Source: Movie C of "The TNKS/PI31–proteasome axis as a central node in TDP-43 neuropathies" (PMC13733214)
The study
The authors express forms of TDP-43, a protein that builds up in ALS and frontotemporal lobar degeneration, in cell lines and mouse neurons, and study proteasome activity and the movement of proteasomes along axons.

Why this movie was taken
It belongs to a set of live recordings of primary cortical neurons from embryonic day 16.5 wild-type mice. This one is for GFP-tagged full-length human TDP-43; companion movies show GFP alone and GFP-TDP-25, a truncated form. For those companions, neurons were transfected on day 5 in culture and imaged on day 7, after 1 h with 1 µM MV151; this one was presumably handled the same way. Red should be MV151, a fluorescent probe that binds the active sites of endogenous 20S proteasomes. No GFP channel is visible in the frames seen. Single panel; spinning-disc confocal. Scale bar 10 µm. The printed clock runs from 0:00 to 1:59, probably min:s.

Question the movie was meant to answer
How do labelled 20S proteasomes behave over time in a neuron expressing full-length TDP-43, and do any move along the axon?

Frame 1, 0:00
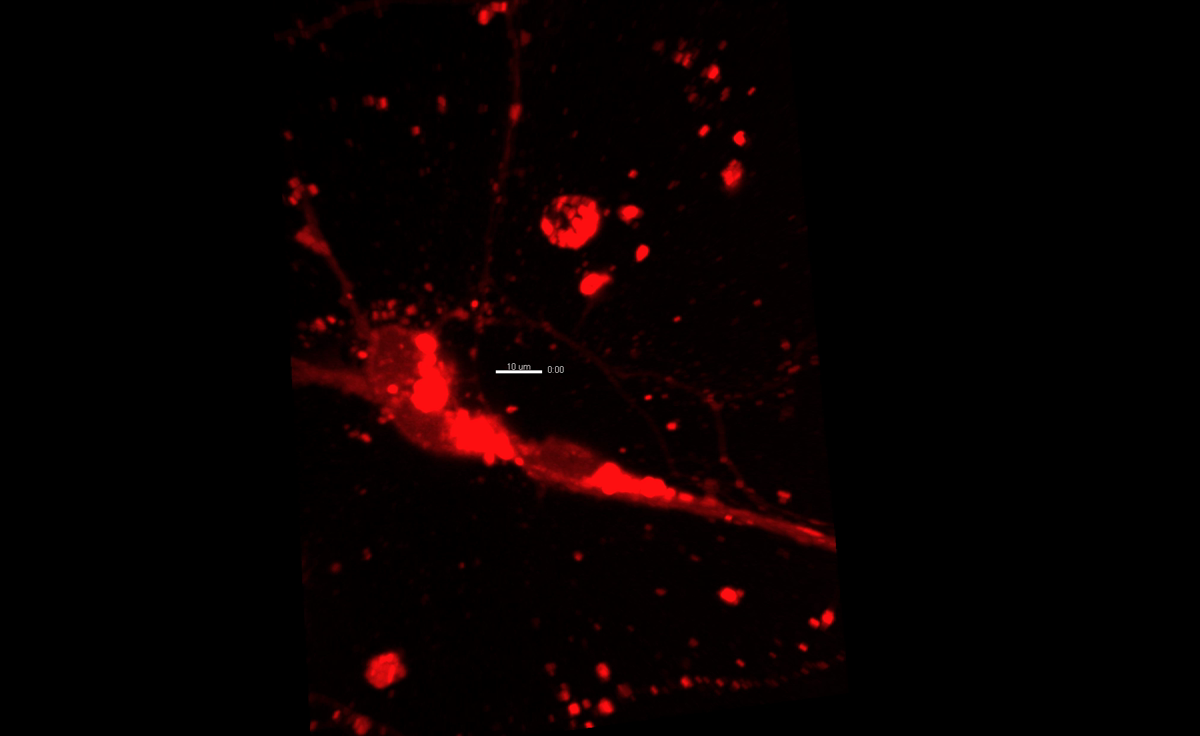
These cortical neurons depend on proteasomes to degrade ubiquitin-tagged proteins, both in the cell body and far out in their processes. The catalytic core is the 20S barrel. MV151 binds covalently to its active sites, so the signal should report active-site-competent 20S, although the bound probe also inhibits the sites it marks. In other work, proteasomes travel along axons on microtubules, partly by riding on motor-driven membranes. Full-length TDP-43 is a mostly nuclear RNA-binding protein that can mislocalize and aggregate when overexpressed. The recording asks whether 20S particles still move in its presence.

At the start, labelled material is very unevenly distributed. Dim signal fills the cell bodies, apparently two or three in a chain, and the thick process leaving them, which fits dispersed proteasomes. Saturated clumps several micrometres across sit beside smooth, rounded dim areas that are probably nuclei, and another lies at the base of the process. These could be proteasome-rich assemblies, but also lysosomes or trapped probe. Thin neurites carry small beads, candidates for transported cargo or for stationary swellings. The isolated, granule-packed round bodies are probably dying cells or debris. Without visible GFP, TDP-43 expression cannot be assigned to any cell, and one frame cannot show motion.

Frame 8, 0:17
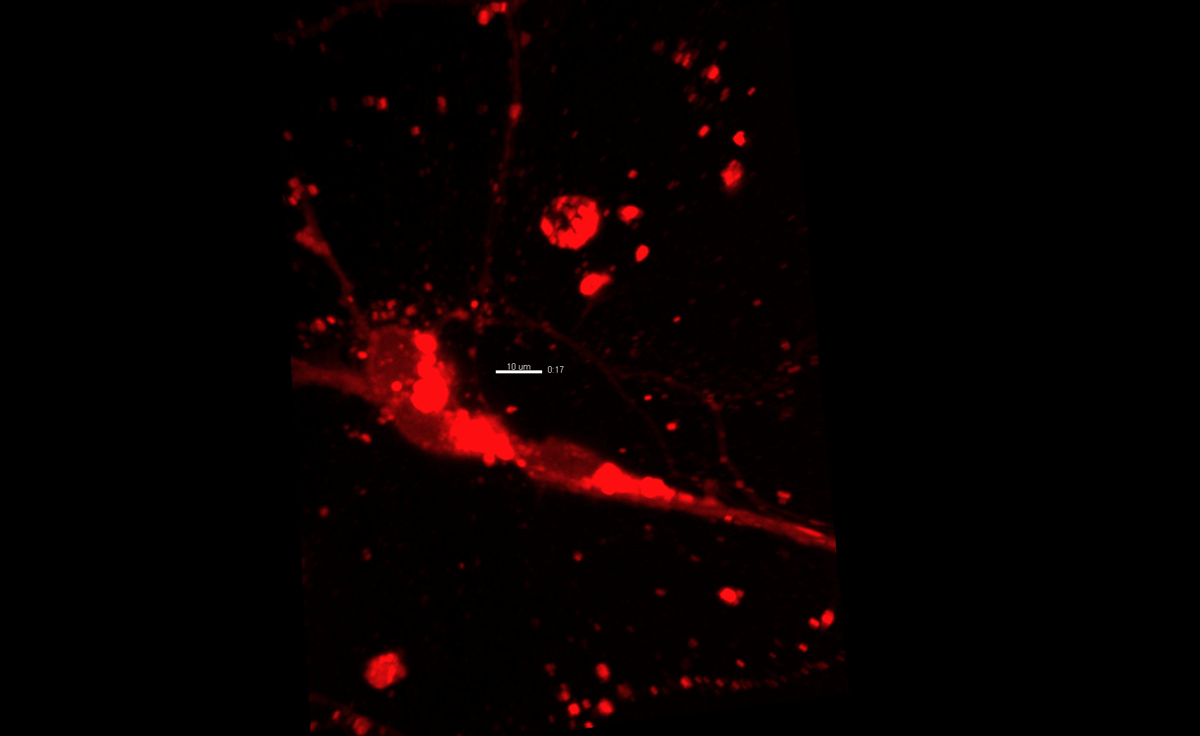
At least one labelled particle is already travelling along a thin neurite. This neurite rises from beside the far part of the thick process, passes a branch point marked by bright beads and arches back above the cell bodies. The faint particle leaves a bead low on the neurite and covers about 7 µm toward the branch point in these 17 seconds. Its average of roughly 0.4 µm/s, slowing as it goes, fits motor-driven transport along microtubules, although distances in this tilted view are approximate. Whether the neurite is an axon, and which way its cell body lies, is not shown. The cargo could be a proteasome-bearing membrane or a labelled lysosome. Inside the thick process, a dimmer particle also creeps about 1.5 µm away from the cell bodies.

Most labelled material stays where it is, so much of it is probably anchored or too bulky to move quickly. A compact particle in the upper cell body shifts about 1 µm toward the large perinuclear clump, mostly in the first 11 seconds, and does not fuse with it. The clumps and most neurite beads hold their places, as expected for swellings or paused cargo. A faint particle outside any visible process travels over 10 µm, but is probably drifting debris. None of this can be attributed to TDP-43.

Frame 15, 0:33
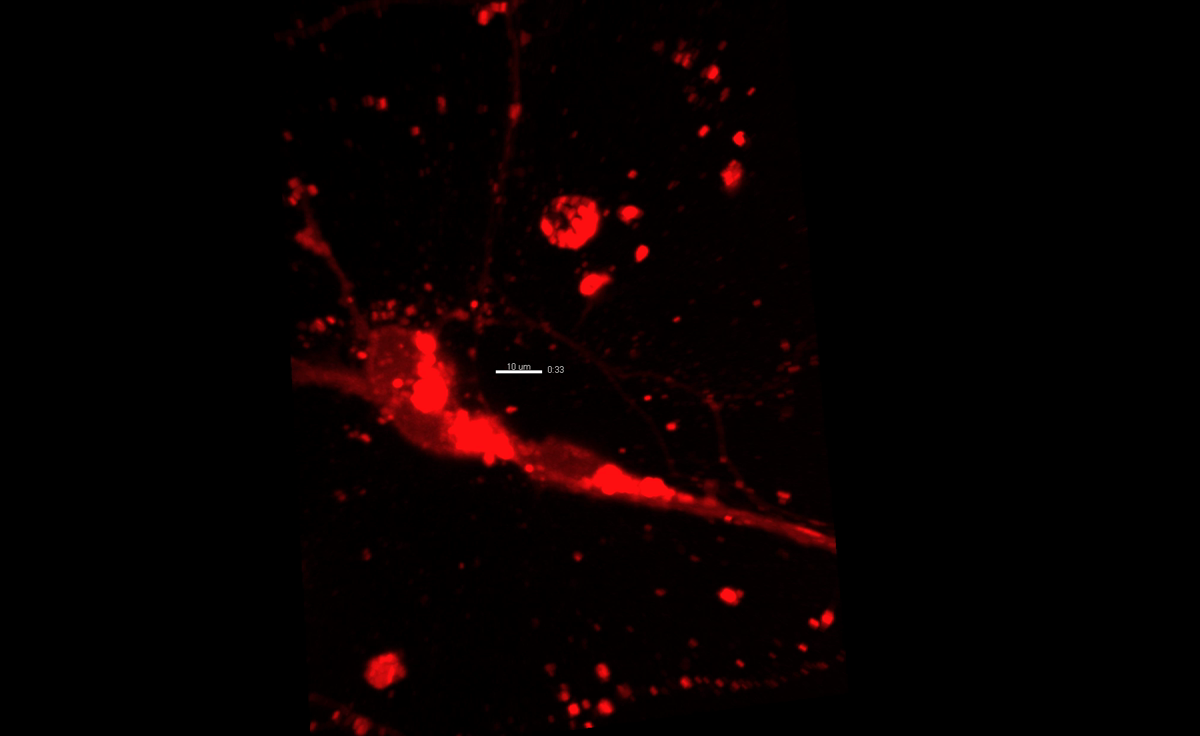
One labelled particle now moves along the narrow neck joining the middle cell body to the next, and the cargo in the thin neurite keeps running while the large assemblies stay anchored. The compact neck particle leaves the edge of the middle cell's clump and covers about 2 µm toward the next cell body. It makes more than half of that run by 0:22, at roughly 0.2 µm/s, then creeps on at less than 0.1 µm/s. A smaller, fainter particle just ahead of it moves the same way by about 2.5 µm. Two particles advancing together could share a microtubule track, but could also be carried by local flow of cytoplasm. Either may be a labelled lysosome.

The neurite particle travels about 6 µm more, at roughly 0.4 µm/s, and reaches the bright beads at the branch point, where it can no longer be separated from them. The particle in the thick process turns round and moves about 2 µm back toward the cell bodies, so transport there can reverse, as it would with opposed motors on one cargo. The particle in the upper cell body shifts well under 1 µm and comes little closer to its clump, which weakens the idea of capture. Most beads stay put.

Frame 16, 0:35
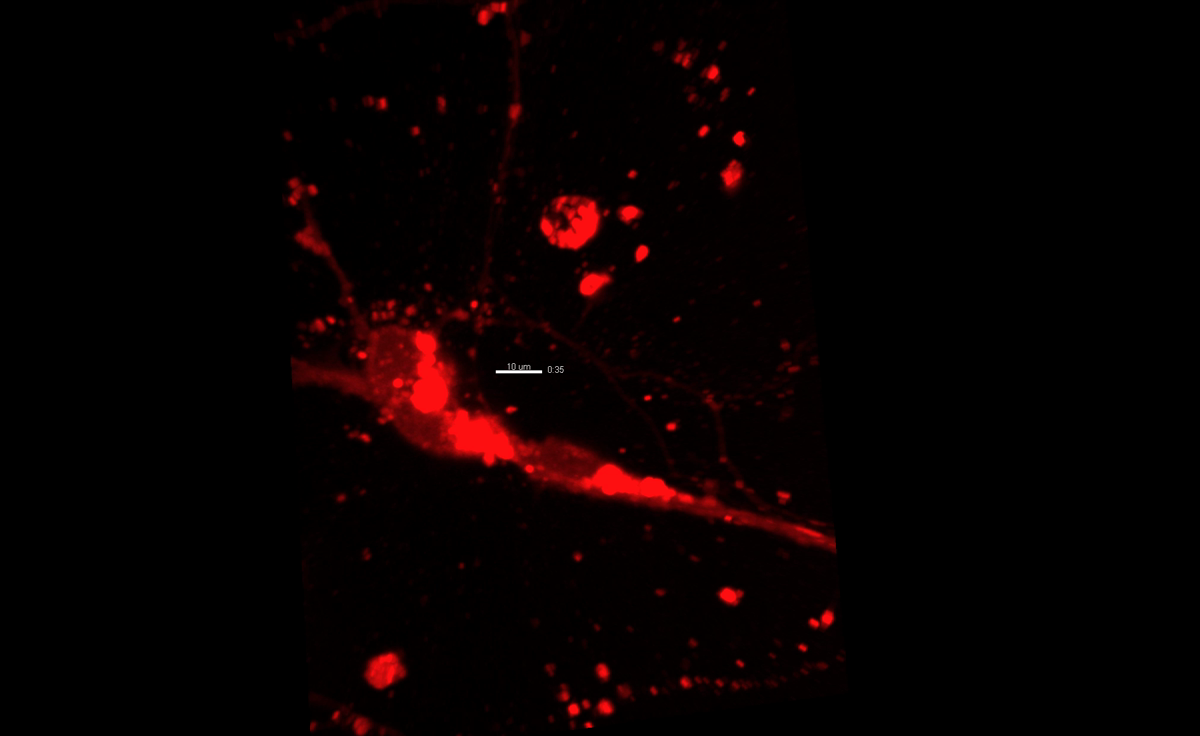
The particle in the neck between the middle cell body and the next has paused, holding its position to within about 0.2 µm over these two seconds. The fainter particle ahead of it has stopped too. Pauses like this fit stop-and-go motor transport, with cargo tethered or obstructed in a narrow, crowded passage, but confined motion would look the same. The particle in the upper cell body is also still, and the large perinuclear clumps keep their outlines.

The particle in the thick process takes a small step, roughly 0.5 µm, further back toward the cell bodies, so not all cargo is at rest. The particle that had been running along the thin neurite is now lost among the bright beads at the branch point, so whether it paused there or is passing through cannot be told. The other neurite beads stay put. Dispersed 20S proteasomes could move without showing as particles.

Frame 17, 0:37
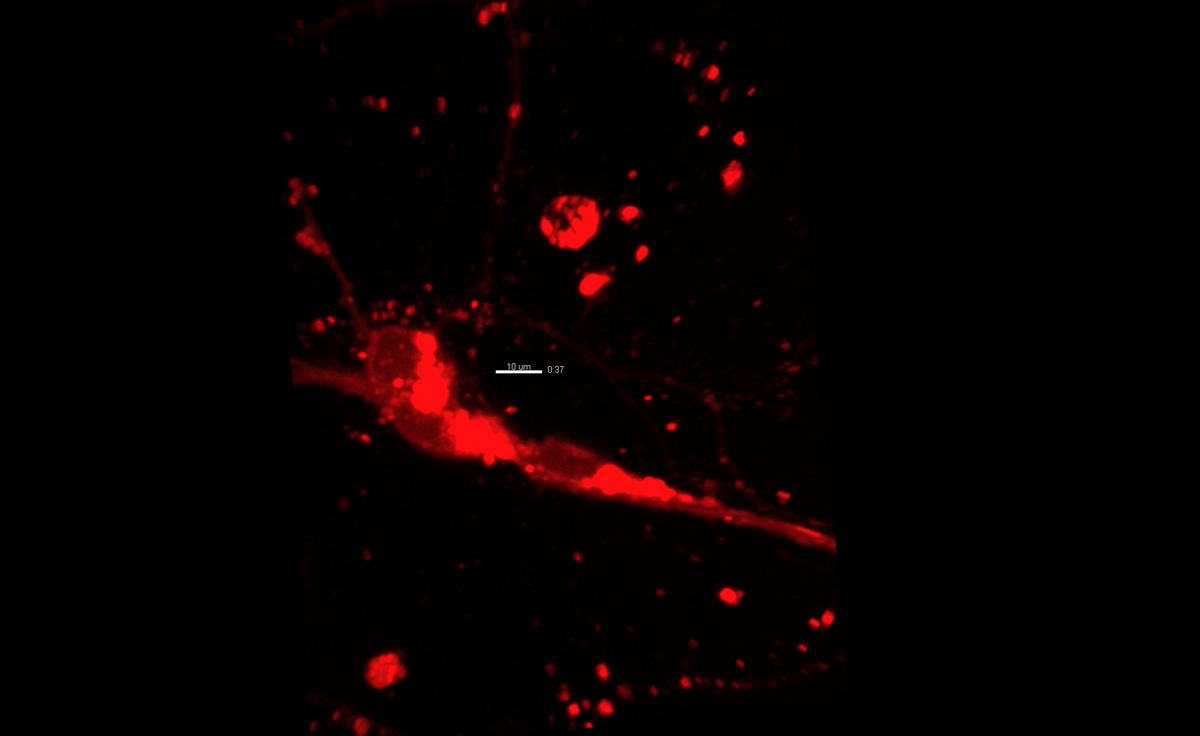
Most labelled assemblies stay anchored or paused for another two seconds. The particle in the neck between the middle cell body and the next is still where it stopped, as is the one in the upper cell body, so the neck particle's pause now lasts about four seconds. That fits tethered or obstructed cargo, but also confined diffusion. The particle in the thick process has also stopped.

The cell bodies and their clumps look slightly brighter and fuller, and the two neighbouring clumps at the base of the thick process now seem joined. Proteasomes are unlikely to have gathered or assemblies fused: the cell bodies and thick process brighten by a few percent together while thin neurites and isolated specks dim, so a small focus shift is more likely, and saturation would hide any gap between clumps.

That dimming also makes the faint cargo in the thin neurite unreadable here. It was last seen entering the branch-point beads and has not yet reappeared beyond them. The other beads hold their places, and nothing bears on TDP-43's effect.

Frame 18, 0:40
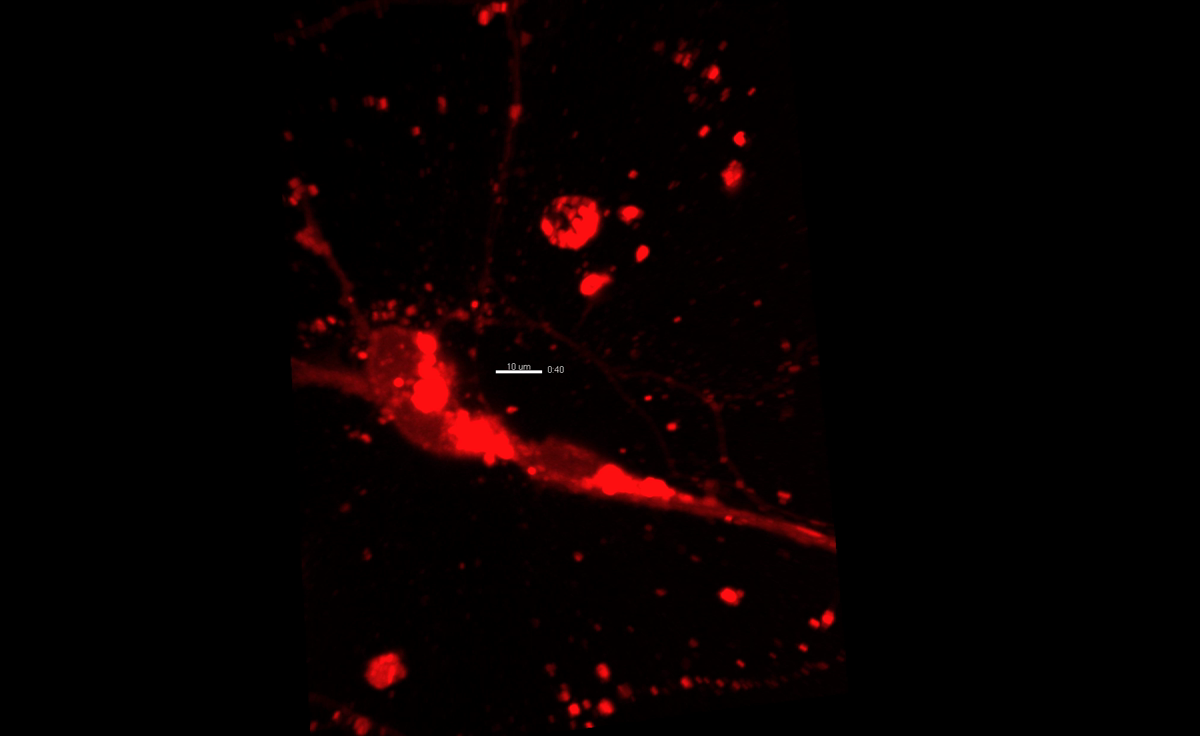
The labelled particle in the neck between the middle cell body and the next is moving again after about four seconds at rest. It advances about 0.7 µm in just over two seconds, near 0.3 µm/s, which matches its fastest earlier rate, and it heads the same way, away from the middle cell's clump. Resuming in the same direction makes stop-and-go, motor-driven transport more likely than confined diffusion, probably with brief obstruction or tethering in the crowded neck. The fainter particle ahead of it stays still, which argues against cytoplasmic flow pushing both. The step is short, though, and MV151 alone cannot tell proteasome-bearing cargo from a labelled lysosome.

The particle in the upper cell body and the large perinuclear clumps stay put. The clumps at the base of the thick process look slightly less merged while some thin neurites grow clearer, supporting the earlier reading of a focus shift over fusion. The running cargo of the thin neurite has still not separated from the branch-point beads, so its progress cannot be read in this step.

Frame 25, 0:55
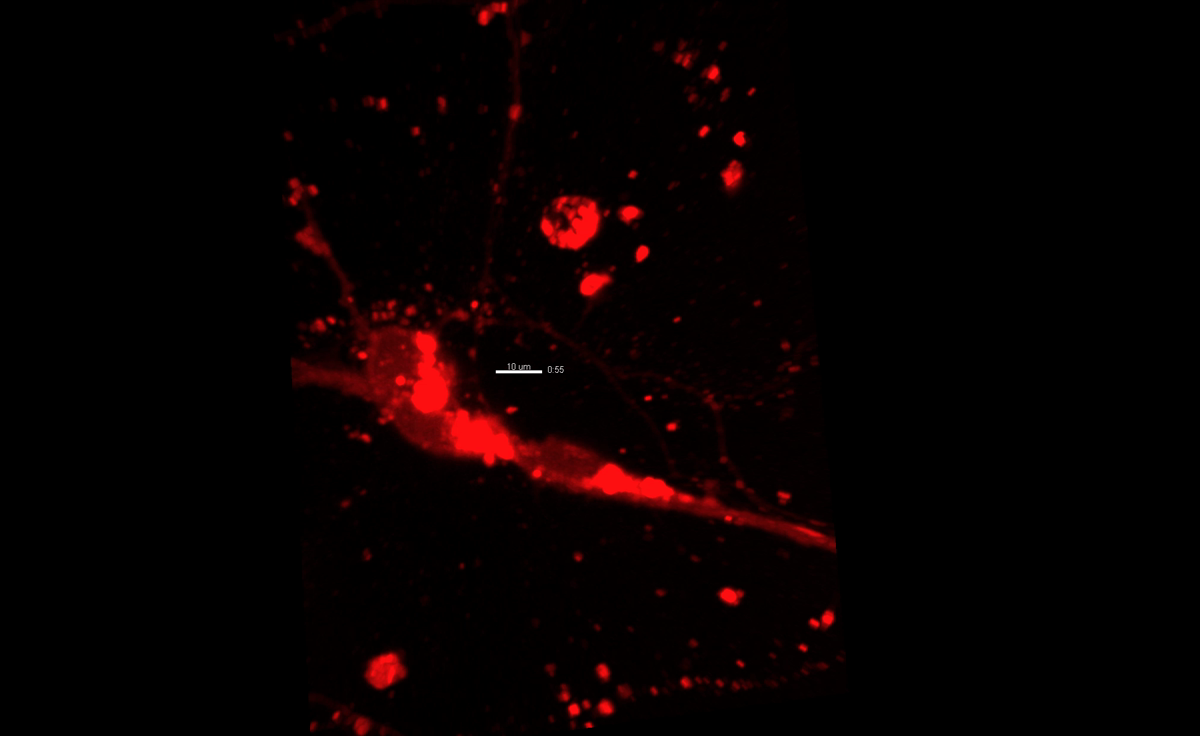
The cargo that ran up the thin neurite has passed the branch point: a faint particle emerges beyond its bright beads at about 0:42 and moves on along the arch, about 2.5 µm by 0:55 at near 0.2 µm/s. Continuing on the same line and in the same direction makes it very probably the same particle, now some 20 µm from where it began. A run that long, without reversal, is hard to explain without motors.

The labelled particle in the neck between the middle cell body and the next also keeps going, in a short burst followed by a crawl. It covers about half of its roughly 1.3 µm in the first two seconds, near 0.3 µm/s, then creeps at about 0.05 µm/s. Burst and slowdown fit motor-driven cargo that is repeatedly hindered. The fainter particle ahead of it takes its own later step of almost 1 µm. Either could be a labelled lysosome.

The particle in the thick process edges about 0.7 µm further back toward the cell bodies and then stops. The one in the upper cell body drifts about 0.6 µm without reaching its clump. The large clumps stay anchored, and most beads along the neurites hold their places.

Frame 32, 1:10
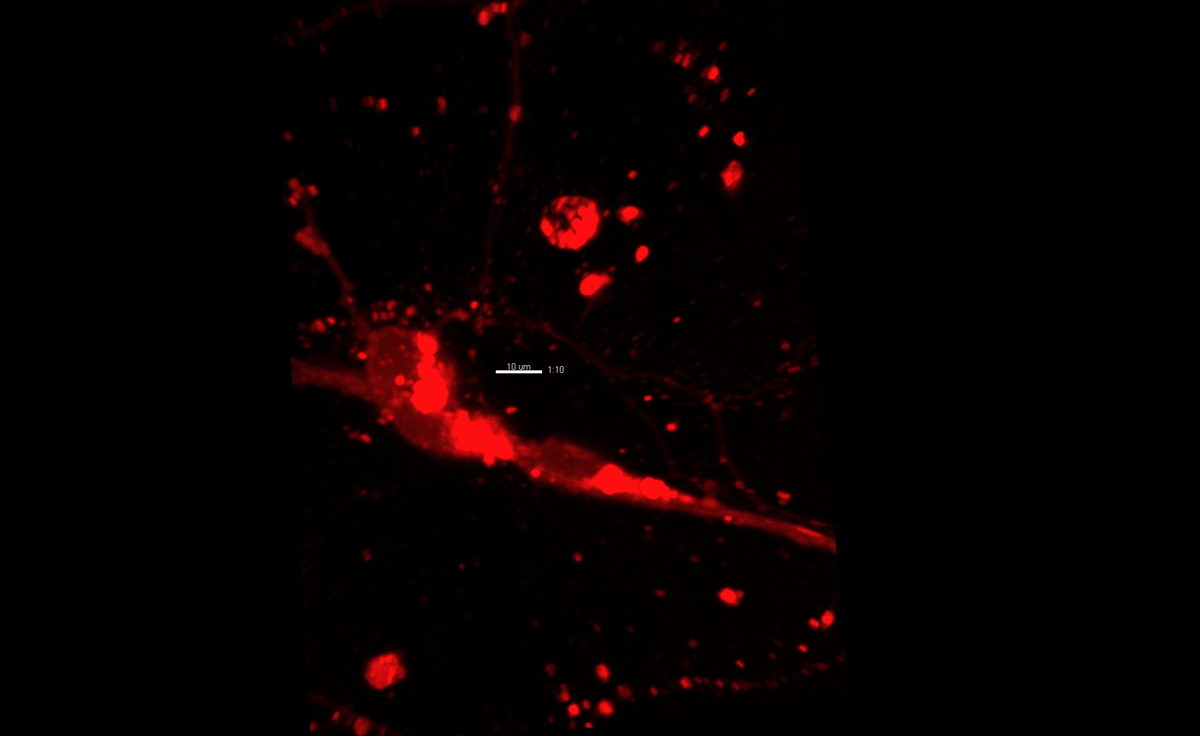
The labelled particle in the neck between the middle cell body and the next reaches its furthest point and begins to turn back. It creeps about 0.4 µm onward until roughly 1:04, then slips back about 0.7 µm toward the middle cell's clump by 1:10, so it ends close to where the interval began without having been held still. The fainter particle ahead of it does not turn back; it settles about 0.5 µm further on. Opposite movements so close together argue against flow of the neck's cytoplasm. Opposed motors on the brighter cargo, or a tether drawing it back, are possible, and choosing between them is a guess.

The particle in the thin neurite continues along the arch, about 3 µm further at near 0.2 µm/s, and approaches the next bead. A much fainter spot probably creeps the other way, down the neighbouring branch toward the thick process. The particle in the upper cell body is still, and the perinuclear clumps keep their places. Most beads also stay put, so selective transport runs past stationary material. Without a matching control here, neither the movement nor the immobility can be attributed to TDP-43, and MV151's own inhibition of proteasomes could also contribute.

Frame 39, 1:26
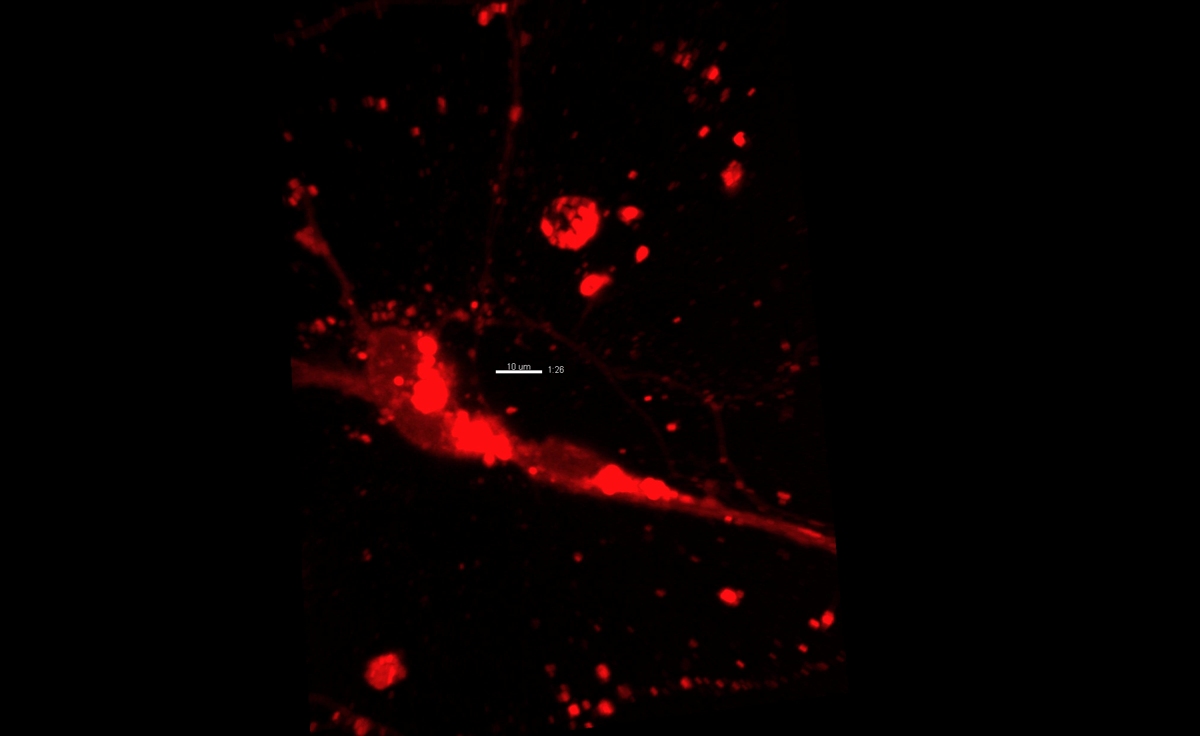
The labelled particle in the neck between the middle cell body and the next keeps slipping back toward the clump it left, by about 0.7 µm. Most of this happens in the first five seconds, at roughly 0.1 µm/s, and a brief forward flick of about 0.4 µm near 1:22 is soon undone. The fainter particle ahead of it holds still, so the whole neck is not flowing. Opposing motors on one cargo could produce this, as could recoil of a stretched tether, but so could confined diffusion, although the particle keeps most of the several micrometres it gained earlier.

The particle travelling along the thin neurite reaches the next bead by about 1:15 and then almost stops beside it. Cargo often pauses at swellings, where tracks end or organelles crowd, in other work; here the bead's own brightness makes the exact pause hard to time. The particle in the upper cell body shifts by no more than about 0.3 µm, near the limit of what can be resolved. The perinuclear clumps remain anchored, and the particle in the thick process and most neurite beads do not advance.

